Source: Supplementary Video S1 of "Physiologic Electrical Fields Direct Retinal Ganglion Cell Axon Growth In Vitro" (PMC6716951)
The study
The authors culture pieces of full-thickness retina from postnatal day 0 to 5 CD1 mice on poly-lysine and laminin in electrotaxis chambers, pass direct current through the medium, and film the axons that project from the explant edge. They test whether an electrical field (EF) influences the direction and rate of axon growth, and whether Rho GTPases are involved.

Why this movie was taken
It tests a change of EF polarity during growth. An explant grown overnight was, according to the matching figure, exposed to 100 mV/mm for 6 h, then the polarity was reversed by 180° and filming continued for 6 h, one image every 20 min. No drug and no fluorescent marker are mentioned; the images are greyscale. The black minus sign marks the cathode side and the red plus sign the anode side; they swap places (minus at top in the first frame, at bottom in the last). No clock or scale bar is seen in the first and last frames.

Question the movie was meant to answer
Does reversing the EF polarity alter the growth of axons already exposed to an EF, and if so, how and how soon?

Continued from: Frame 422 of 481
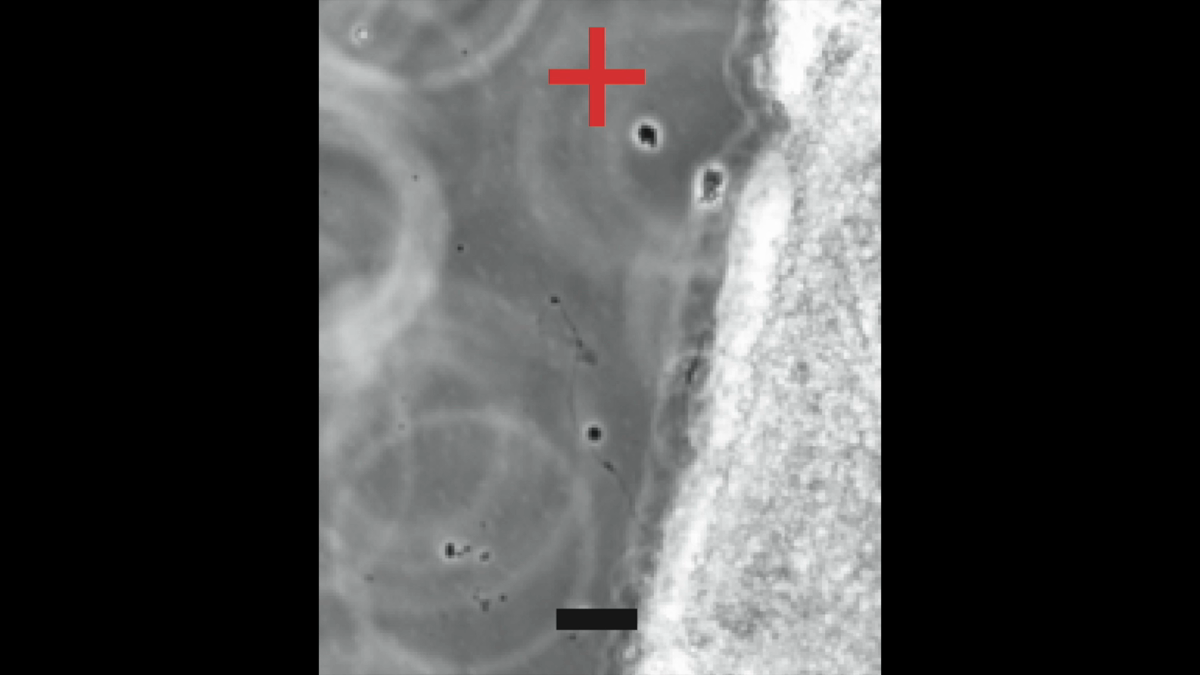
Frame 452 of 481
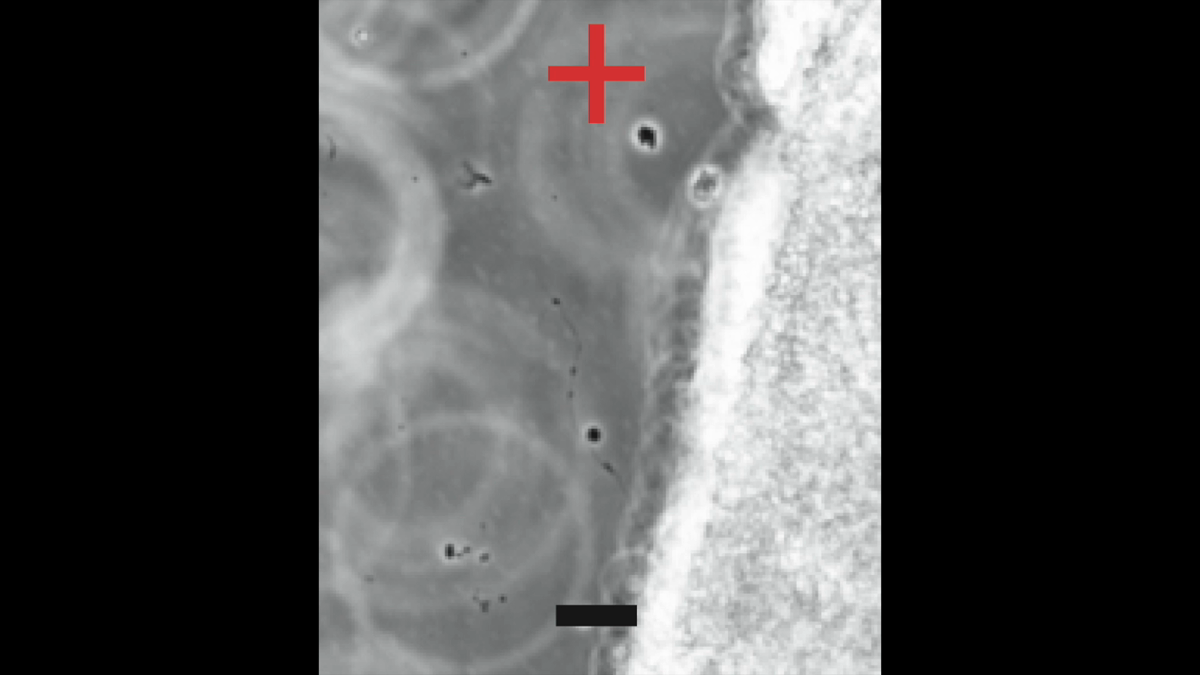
The long axon loses its exploratory ending rather than turning it into new cathodal growth. The thick, spread ending beside the shaft disappears within one image step, leaving a thin, bowed shaft with small dark beads further along it toward the new cathode and the explant. The growth cone probably collapsed and withdrew as actin support failed, although it could be hidden against its own shaft. The beads may be axonal swellings, or material from the withdrawn ending moving back toward the cell body. The outer hairpin point stays put, so adhesion there probably outlasts the tip's activity. Reversal was thus followed by prompt redirection of this axon, but its late growth is not sustained.

At mid-margin, the short dark remnant also vanishes into the fringe, leaving no visible cathodal process there.

The explant margin now shifts outward along most of its length, even near the anode, covering part of the axon's base, so the earlier pivot has not continued. The compact notch cell becomes rounder and paler, compatible with swelling or death. A branched body newly appears on open laminin toward the anode; with no visible shaft, it could be a cell or settled debris.

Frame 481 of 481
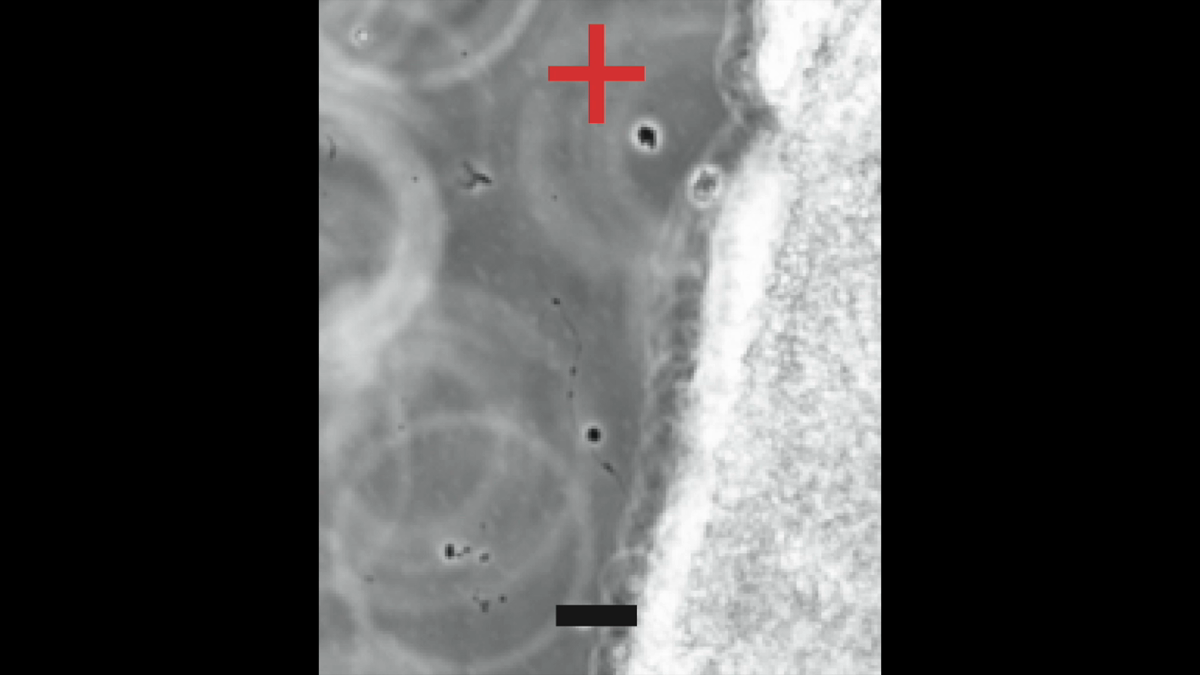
The axons, the notch cell and the retinal edge cannot be judged over this interval, because the previous image is simply held to the end. Stillness here therefore says nothing about whether the long axon had stalled or the notch cell had died.

The whole film in fact consists of seventeen successive images, ten before the reversal and seven after it. At the stated 20 min interval they would cover about 5 h 20 min; they reach 12 h only if images were left out, so elapsed times remain uncertain although the order of events is secure.

The record thus ends with the long axon's shaft and outer hairpin point still on the laminin, but no growth cone visible. What it supports is that an axon already growing toward one cathode can redirect its tip toward the new one, within two image steps of the reversal. This fits growth cones that keep reading the field, probably through rebiased actin and adhesion. The mid-margin axon responded only briefly, and the movie cannot show whether Rho GTPases mediate the turn.

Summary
The explant's cut edge extends axons, probably from retinal ganglion cells, onto laminin. Their growth cones probably advance by coupling actin assembly to integrin adhesions, with microtubules consolidating the shaft behind. The film holds seventeen successive images, ten before reversal and seven after; at the stated 20 min interval they cover about 5 h 20 min, or 12 h only if images were left out. Order is secure, elapsed time is not.

Under the first polarity, one axon emerged near the anode end by frame 32 and bent toward the cathode by frame 62. It paused and forked at frame 122, then passed a particle and grew persistently along the field by frame 242. Other processes were less aligned: the mid-margin axon branched outward and toward the anode.

After reversal, marked from frame 272, the long axon's end formed a hairpin by frame 302 and doubled back toward the new cathode by frame 362. The mid-margin axon sent out a brief cathodal process. Both responses faded: the long axon's returning arm shortened to a faint stub by frame 422, a new ending arose from the shaft, and that too was gone by frame 452. The explant edge retracted, pivoted abruptly, then spread outward.

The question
The movie answers partly. Reversal was followed by redirection: the long axon had grown toward the first cathode by frame 242, was longer still in the first reversed image, had its tip hooked toward the new cathode one image later, and had a longer returning arm by frame 362. The turn came 20 to 40 min after the switch at the stated interval, or 45 to 90 min if the images span 12 h. The newest stretch was withdrawn or dragged back, while the shaft nearer the explant stayed in place. This favours a growth cone that keeps reading the field. Embryonic chick RGC axons also grow toward the cathode (PMC10313674), and in the companion movie several axons bend toward a cathode moved by 90°.

The mid-margin process in frame 302 agrees but did not last, and frames 422 to 452 show no sustained growth. The tissue pivoted in the same step as the turn, and with essentially one clear axon and no unreversed control, mechanical disturbance or chance turning cannot be excluded. Neither a change in growth rate nor Rho GTPase involvement can be judged.

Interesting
First, the long axon developed dark swellings after reversal: one sits beside the particle from frame 302, another appears at the shaft's bend by frame 392, just where the late ending then projects, and two lie further toward the explant by frame 452. They could be branch sites, stalled organelles, early degeneration or material returning from the withdrawn ending. The swellings are clear, their cause is not. Live mitochondrial and microtubule labels, with unreversed and no-field controls, would help.

Second, the hairpin's apex slipped back by frame 332, then stayed put while the returning arm first grew and later vanished. This suggests a local adhesion outlasting the growth cone. I am moderately sure of the persistence, less of the cause. Paxillin imaging or varying laminin density could test it.

Third, the explant margin retracted under the first polarity, mostly by frame 122, barely moved up to frame 272, pivoted abruptly by frame 302, and finally moved outward. Tissue contractility or adhesion may respond to the field, though culture relaxation or handling at the switch is as likely; the companion explant's edge also shifts. The movement is certain, the link to the field weak. Repeating with the polarity order swapped, without a field, or with a myosin inhibitor would separate these.

